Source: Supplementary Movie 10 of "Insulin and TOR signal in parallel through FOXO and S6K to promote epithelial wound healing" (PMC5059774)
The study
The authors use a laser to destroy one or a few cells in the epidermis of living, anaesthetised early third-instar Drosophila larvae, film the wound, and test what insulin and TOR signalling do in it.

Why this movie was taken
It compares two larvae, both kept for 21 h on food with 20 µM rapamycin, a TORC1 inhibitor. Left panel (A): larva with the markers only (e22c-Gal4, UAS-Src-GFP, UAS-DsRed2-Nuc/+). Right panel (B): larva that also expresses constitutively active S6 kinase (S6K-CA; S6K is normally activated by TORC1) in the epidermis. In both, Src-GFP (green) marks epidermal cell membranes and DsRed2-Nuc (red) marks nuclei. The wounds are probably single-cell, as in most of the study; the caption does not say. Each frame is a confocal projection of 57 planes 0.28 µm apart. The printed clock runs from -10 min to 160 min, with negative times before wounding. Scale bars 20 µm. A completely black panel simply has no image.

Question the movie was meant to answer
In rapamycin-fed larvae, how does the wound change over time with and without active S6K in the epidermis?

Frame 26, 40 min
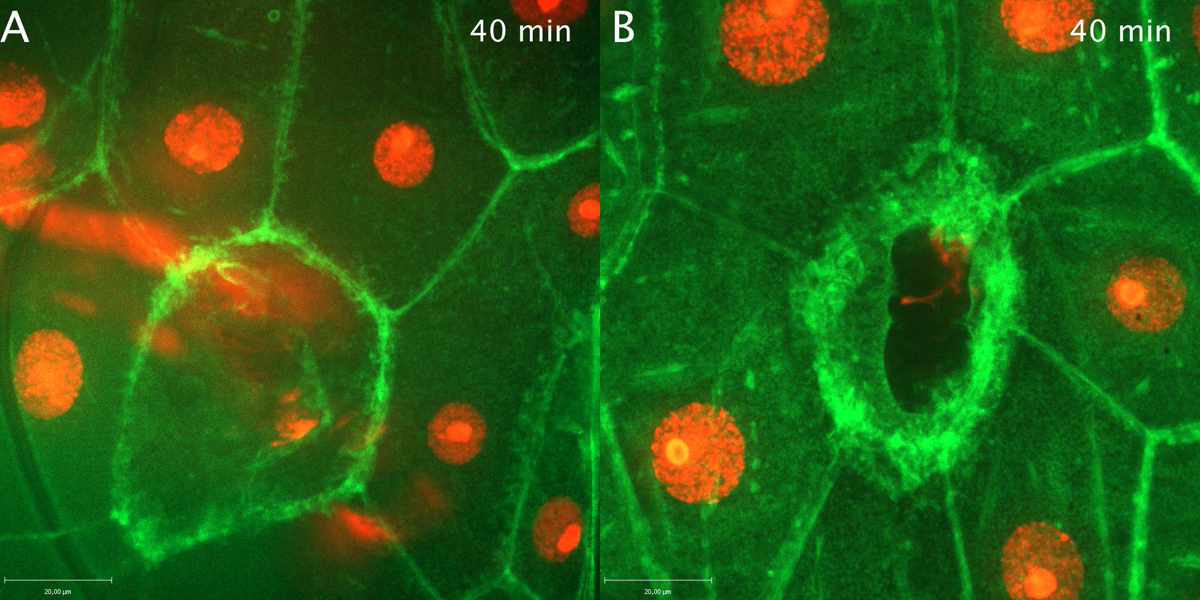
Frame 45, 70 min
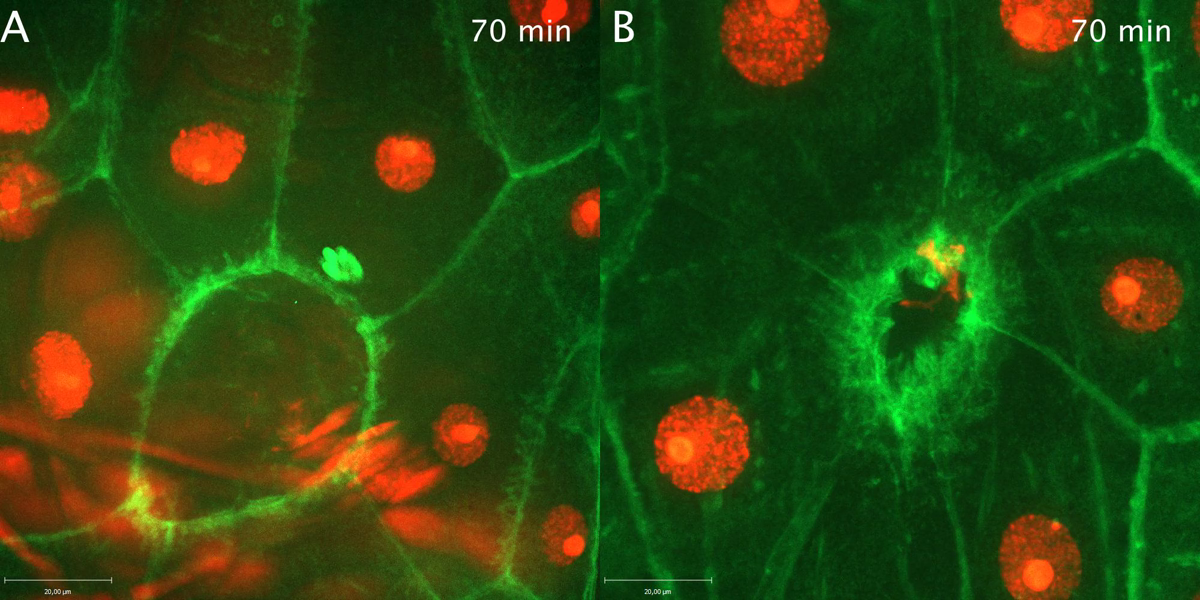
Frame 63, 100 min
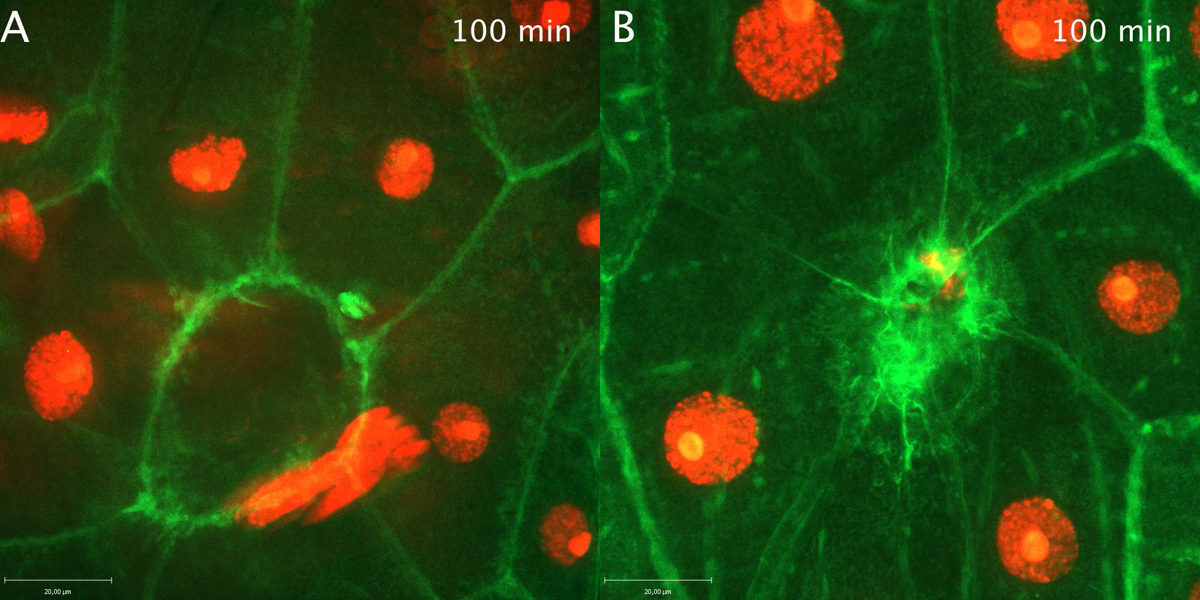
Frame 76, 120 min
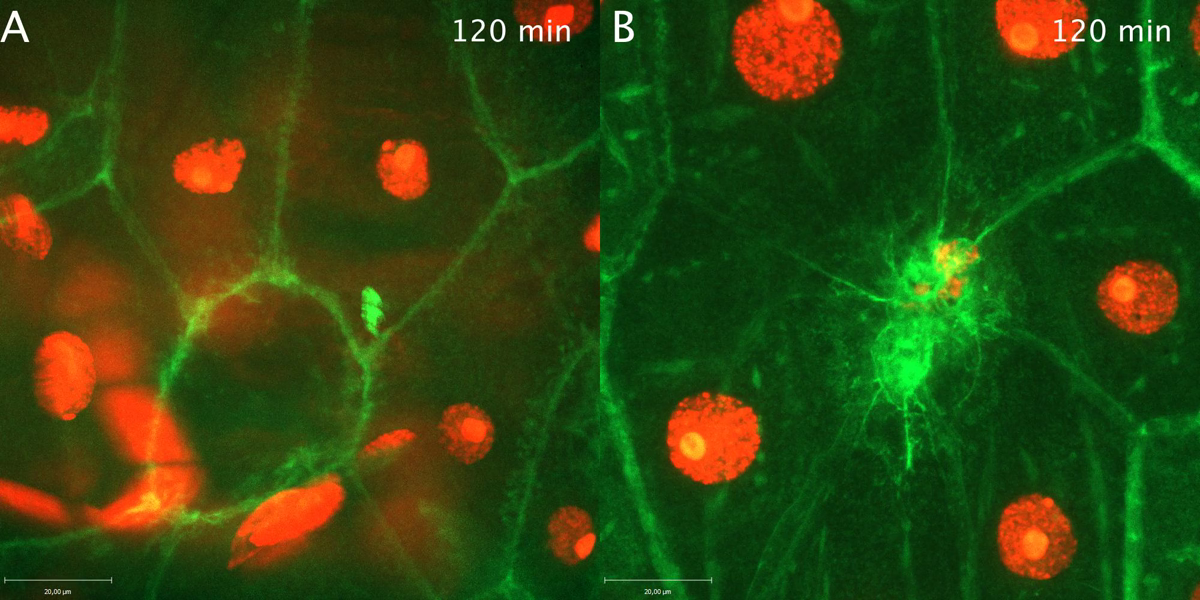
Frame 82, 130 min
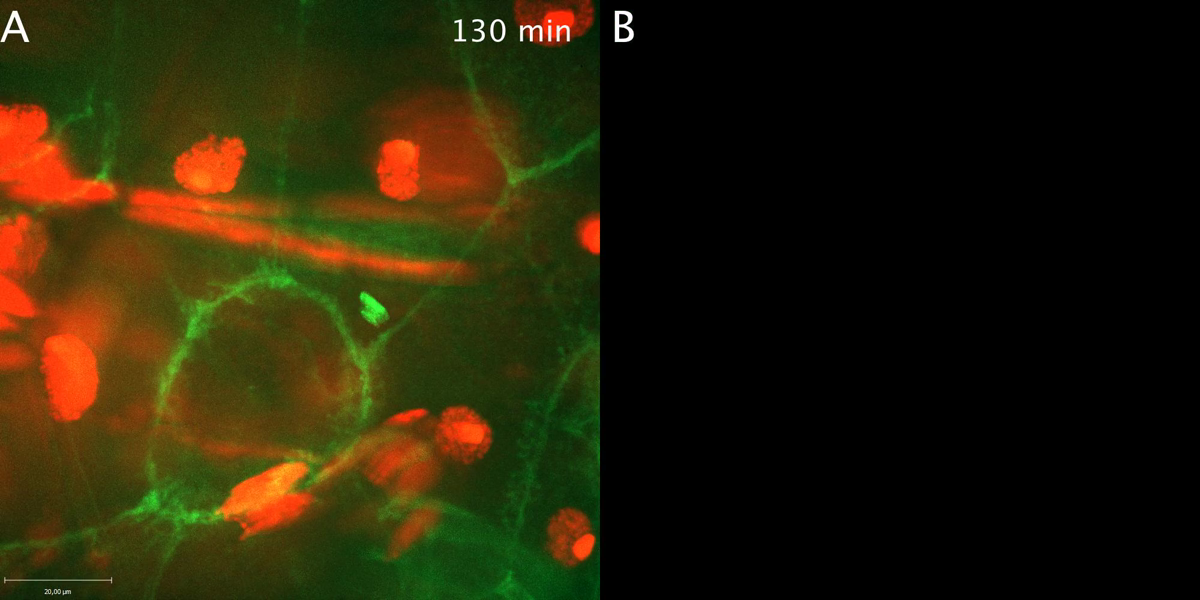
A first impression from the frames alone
The rapamycin edge rounds and draws in, then stalls without a broad membrane band. Seen: without S6K-CA the outline rounds and shrinks between 20 and about 80 min, then stays near 40 x 44 µm to 160 min. Its Src-GFP rim stays thin and has outward hairs. The S6K-CA edge builds a deep frilly band all round by 40 min, before its fastest shrinkage, and covers the gap by 120 min. Inference: closure may have two separable steps, an early pull that tolerates low TORC1-S6K output and a later membrane advance that needs it. A mechanical stall (adhesion, or tension balance at a critical radius) would look the same. Only one larva per condition was filmed.

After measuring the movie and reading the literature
Drug-slowed wound edge shrinks, then stalls
In one rapamycin-fed fly larva the wound outline rounded up, shrank by about 40% and then nearly stopped, with little membrane growing inward; the paper already reports the delay and that some such wounds stay open, and its other pictures suggest the membrane band is late or partial rather than always missing.

When one cell of the larval epidermis is killed, its neighbours draw in and send thin membrane sheets into the gap. The first reader noticed that in a rapamycin-fed larva the edge draws in, then stops, without the broad band seen when active S6K is supplied. The cause is untested: I saw no myosin image, recoil cut or second movie under rapamycin.

In the one rapamycin-only larva filmed, the pixels agree. The outline falls from 2336 µm² at 10 min to 1460 at 80 min, then stays at 1310-1440 from 90 to 160 min. The rim remains thin. Late on, a dim skirt creeps inward on the lower and right sides, so inward membrane is reduced rather than absent. Outward hairs also occur on distant borders and mean little. In the one S6K-CA larva a deep band is present by 40 min, before the fastest loss of area, and the gap is almost covered by 100 min.

In the untreated wound of Movie 2, membrane sheets fill the interior at an outline of about 1300-1450 µm², the size at which the rapamycin wound stalls nearly empty. That suggests weak protrusion. But two measurements speak against separable steps. The early pull is slowed too, reaching 62% at 80 rather than about 46 min. And the control outline keeps shrinking, to about 1050 µm² at 94 min, several times faster than the stalled edge. Median inner rim width, moreover, does not separate the two.

The source paper narrows the claim further. It plots delay and rescue, says 43% of 20 µM wounds were open at 4 h and left out of the mean, and appears to print this larva in Fig. 7a. Its mean curve has no plateau. Of two different 20 µM larvae shown, one, this one, lacks a thick band; the other has a partial band by 60 min and is open at 100. S6K-RNAi without drug gives a thin hairy rim at 60 min but a band by 127, which supports S6K involvement and a late band. The InR-DN wound of Movie 9 has a similar thin-rim stage before closing, so the feature may mark slow wounds in general.

The paper measures the space between lamellipodia, not outline and band separately. Closure by cable without lamellipodia, and slower keratinocyte migration under rapamycin, are known. What remains is one larva with a late plateau and little inward membrane. I favour general slowing with a late, weak band (55%); a specific block of membrane advance is possible (20%).

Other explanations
1. Two separable steps, with membrane advance as the specific S6K-dependent step (the first reader's idea): about 20%. For: rounding and contraction occur with little inward membrane; control fills by membrane at a similar outline size. Against: every contrary measurement above, chiefly slowed outline contraction, control outline continuing past the stall size, and a partial band in another 20 µM larva.
2. Mechanical stall (adhesion to cuticle or dead-cell remnant, tension balance): about 15%. For: the outline rate drops about elevenfold after 80 min, and no clear hole is seen in the remnant at 10 min, unlike B. Cable-adhesion balance with a critical size is known in cultured keratinocytes (PMC4309897). Against: the critical diameter there, about 150 µm, is far above 40 µm; tension was not measured here.
3. Unhealthy larva, focus or fading hiding a band: about 10%. For: green falls by nearly half, bright out-of-focus bodies cross the field. Against: the thin rim and distant junctions remain visible, so a band like B's should be.
Slow wounds in general may pass through a thin-rim stage: InR-DN falls from 1992 to about 1400 µm² by 90-105 min before its band fills in. This weakens any claim of specificity to S6K.

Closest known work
PMC5059774 (source, opened) is nearest: same larva, the delay, rescue by S6K-CA, and the non-closing fraction. Left as new: outline and inner band followed separately in this one larva, showing a late plateau with little inward membrane.
PMC6352908 (opened): review of larval wound repair, cites the source for TOR/S6K and describes both protrusions and a cable; no rapamycin edge phenotype in the passages read.
PMC5221764 (opened): rapamycin or Raptor knockdown reduces hypoxia-driven keratinocyte motility and migration; same direction, cultured mammalian cells, no outline/protrusion split in the passages read.
PMC4309897 (opened): keratinocyte gaps over a non-adhesive floor close by cable contraction without lamellipodia, below a critical size; same general separability, no TOR manipulation in the passages read.
PMC4510701 (abstract only): crawling and cable closure depend on gap geometry. PMC3053312 (abstract only): crawling alone can close model wounds.

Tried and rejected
Tracing at -10 min in panel A (out-of-focus glow), and of the control after about 46 min (path jumps to the inner lip of the sheets): rejected, replaced for the control by single hand-marked vertices without repeat or error estimate. At 46 min the two methods give 1347 and 1457 µm². Band thresholding in panel B before 50 min failed. Median inner half-width did not separate control from rapamycin, so the 'missing band' rests on viewing and not on that number. InR-DN tracing late in the movie (from about 105-120 min) is unreliable once the band covers the rim. The idea that the normal outline also halts at the stall size was rejected: the control and S6K-CA outlines pass it. Outward hairs as a wound-edge feature: rejected. Searches for a later larval syncytium/autophagy paper returned nothing relevant.

